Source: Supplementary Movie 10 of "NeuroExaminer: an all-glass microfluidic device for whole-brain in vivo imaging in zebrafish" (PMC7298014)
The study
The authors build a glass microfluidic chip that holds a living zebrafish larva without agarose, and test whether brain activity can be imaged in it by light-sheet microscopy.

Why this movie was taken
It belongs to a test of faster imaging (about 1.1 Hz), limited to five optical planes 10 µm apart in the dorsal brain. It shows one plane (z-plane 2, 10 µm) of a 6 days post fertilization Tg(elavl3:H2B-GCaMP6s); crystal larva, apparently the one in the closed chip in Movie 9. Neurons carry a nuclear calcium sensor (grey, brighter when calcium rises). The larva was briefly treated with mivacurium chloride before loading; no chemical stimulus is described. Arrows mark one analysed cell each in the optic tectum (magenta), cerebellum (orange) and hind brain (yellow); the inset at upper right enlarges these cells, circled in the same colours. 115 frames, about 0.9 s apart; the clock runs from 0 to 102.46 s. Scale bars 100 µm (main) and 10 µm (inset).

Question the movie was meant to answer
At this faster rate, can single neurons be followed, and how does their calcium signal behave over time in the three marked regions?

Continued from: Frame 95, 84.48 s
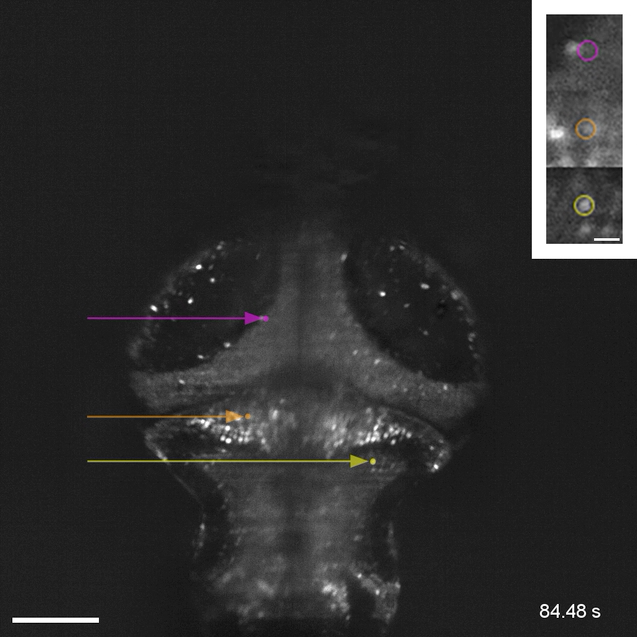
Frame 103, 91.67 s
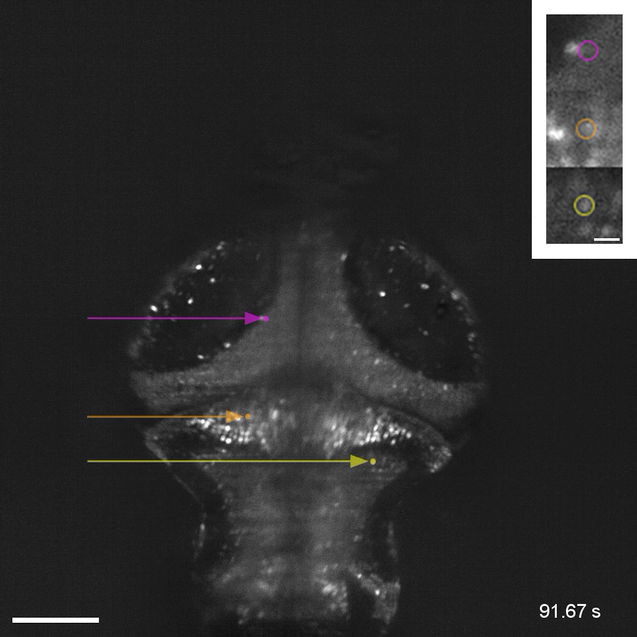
The marked hindbrain neuron is already returning toward rest from its second bout. Its nucleus peaks near 85–86 s, stays distinct until about 88 s, then dims and is only modestly above background at 91.67 s. The first transient peaked near 42 s and took more than twenty seconds to fade, so this shorter one probably followed a briefer burst. Because the same cell, with the same pumps and sensor, can fade faster, fixed slow clearance is now a weaker explanation for the first long tail, and prolonged or repeated spiking a better one.

The pair just caudal to it again diverges: the nucleus that had stayed bright dims, while its lateral partner recovers slightly. In the tectum, a small caudal nucleus on each side dims while nearby bright cells persist, consistent with separate calcium decays. The lateral caudal hindbrain cluster goes on fading. The medial cerebellar nuclei are steady at first and begin a slight rise at the end of the interval. The marked cerebellar neuron remains a faint spot, and the tectal neuron stays at rest.

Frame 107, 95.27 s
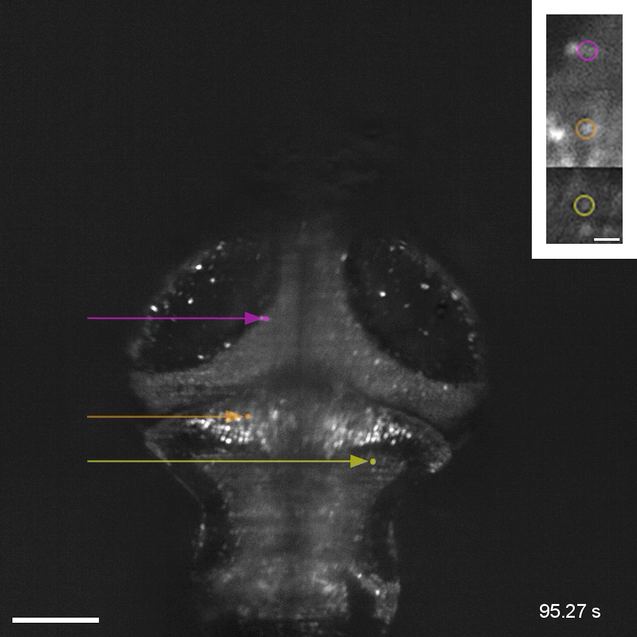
The marked tectal and cerebellar neurons start to rise together for the third time. The tectal nucleus brightens from about 93 s and is clearly raised at 95.27 s. The cerebellar spot gains contrast steadily from about 92 s, while the bright nucleus beside it holds nearly steady. Cerebellar nuclei on both sides and the midline of the caudal hindbrain brighten as well. With earlier starts near 17 and 54–58 s, this population is recruited roughly every 35–40 s, so a slow recurring drive is more likely than chance; its source is not visible.

The marked hindbrain neuron completes its second bout: its nucleus, modestly above background at 91.67 s, merges with the surrounding tissue by 95.27 s. From its bright phase near 85 s, the whole decline took roughly ten seconds, consistent with extrusion and GCaMP6s release after a burst that was not renewed. Of the pair just caudal to it, one nucleus stays faintly visible while the other sinks further, so even these close neighbours do not decay in step.

The lateral caudal hindbrain cluster loses brightness, as it did when the earlier events began; a slight shift may contribute there.

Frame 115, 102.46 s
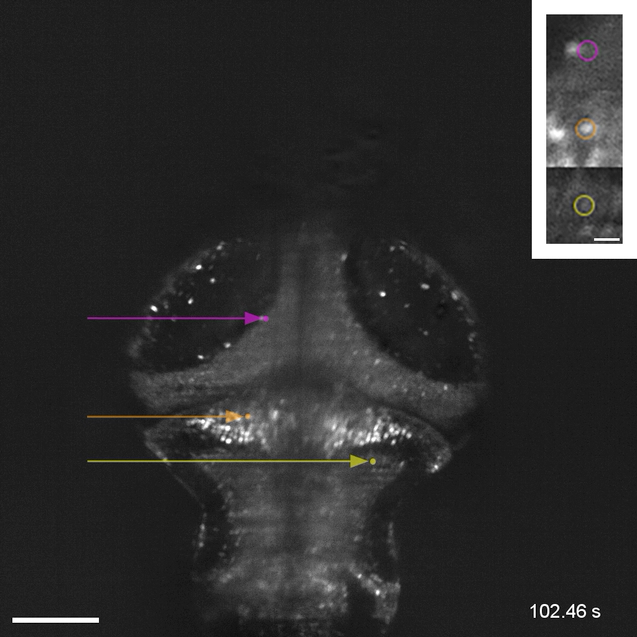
The marked cerebellar neuron is in its third calcium transient as the recording ends. Its nucleus brightens steadily from 95.27 s and is at its highest of this event at 102.46 s, while the bright nucleus beside it barely changes, so a new burst is likelier than a focus shift. Other cerebellar nuclei on both sides rise too. Its three rises begin near 17, 54 and 92 s, about 37 s apart; this decay is not recorded.

The marked tectal neuron completes its third transient, peaking near 97 s at about 40% of its first and almost back to rest by 102 s. As before, it starts with the cerebellar cell and stops sooner, so a common drive with different local responses fits both.

The marked hindbrain neuron stays at rest, as it also did early in the previous cerebellar rise's decay. A nucleus at the lateral margin of the hindbrain on its side brightens strongly by the end.

Over the recording, the tectal and cerebellar cells share a slow recurrence, while the hindbrain cell fires mainly outside it. At 0.9 s sampling, these bouts can be followed, but not individual spikes.

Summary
This unanaesthetised larval brain produces ongoing activity without a described stimulus. When a neuron spikes, calcium enters and reaches its nucleus, brightening GCaMP6s; extrusion and slow calcium release from the sensor return the signal toward rest. Nuclear brightness therefore reports recent firing, delayed and smoothed over seconds.

The marked tectal neuron has three transients, peaking near 22, 62 and 97 s, the later two about a third to 40% as large as the first. The marked cerebellar neuron rises at nearly the same times, from about 17, 54 and 92 s, but stays raised longer: its first event is a plateau to 27 s that fades by about 40 s, its second and largest is high from 58 to 64 s and faint by 71 s, and its third is still rising at the end. Many cerebellar nuclei on both sides and the midline of the caudal hindbrain rise with them. The hindbrain neuron instead climbs from about 31 s to a peak near 42 s, fades over more than twenty seconds, and has a shorter bout from about 82 to 95 s. The brightest cerebellar nuclei and most cells in the tectal neuropil change little.

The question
The movie answers it clearly for the three marked neurons, partly for their regions. Each nucleus stays within its circle for 102 s, with a slow drift of only one to two micrometres, and seconds-long transients span several frames. The tectal and cerebellar neurons are raised together three times, roughly 35–40 s apart, with the tectal signal ending sooner each time; the hindbrain neuron's two bouts peak between these events. Activity is therefore partly coordinated across regions. The cerebellar cell represents much of its local population, whereas the tectal cell does not, since few other tectal nuclei follow the same course. Single spikes, exact firing onsets and any advantage over slower imaging remain unresolved.

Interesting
1. A slow cycle runs through the cerebellum and medial hindbrain. The five-plane movie of the same larva, which contains this stretch, shows it at every depth, stronger in the deeper planes, with peaks about 37–50 s apart. It is bilateral, unlike the left–right alternation reported for the anterior hindbrain turning circuit (PMC4841782). The changes do not resemble a displacement between adjacent planes, so I am fairly confident that activity dominates; the driver is unknown. Motor-nerve recording could test whether intended swimming accompanies it, and a calcium-insensitive nuclear marker could measure any remaining movement.

2. Single nuclei at the lateral cerebellar edges and the lateral caudal hindbrain cluster are most active when the medial cerebellum is quiet. Inhibition between groups is one possibility. Confidence is moderate at the edges, where nuclei light up separately, and lower in the caudal hindbrain, which moves slightly with the cycle. Silencing one group while recording the other could test this.

3. The brightest cerebellar nuclei and many sparse neuropil cells stay bright throughout. Strong sensor expression, high resting calcium or sustained firing could explain this. The persistence is clear; its cause is not. Electrical recordings, silencing spikes with tetrodotoxin and a reference fluorophore could distinguish them.

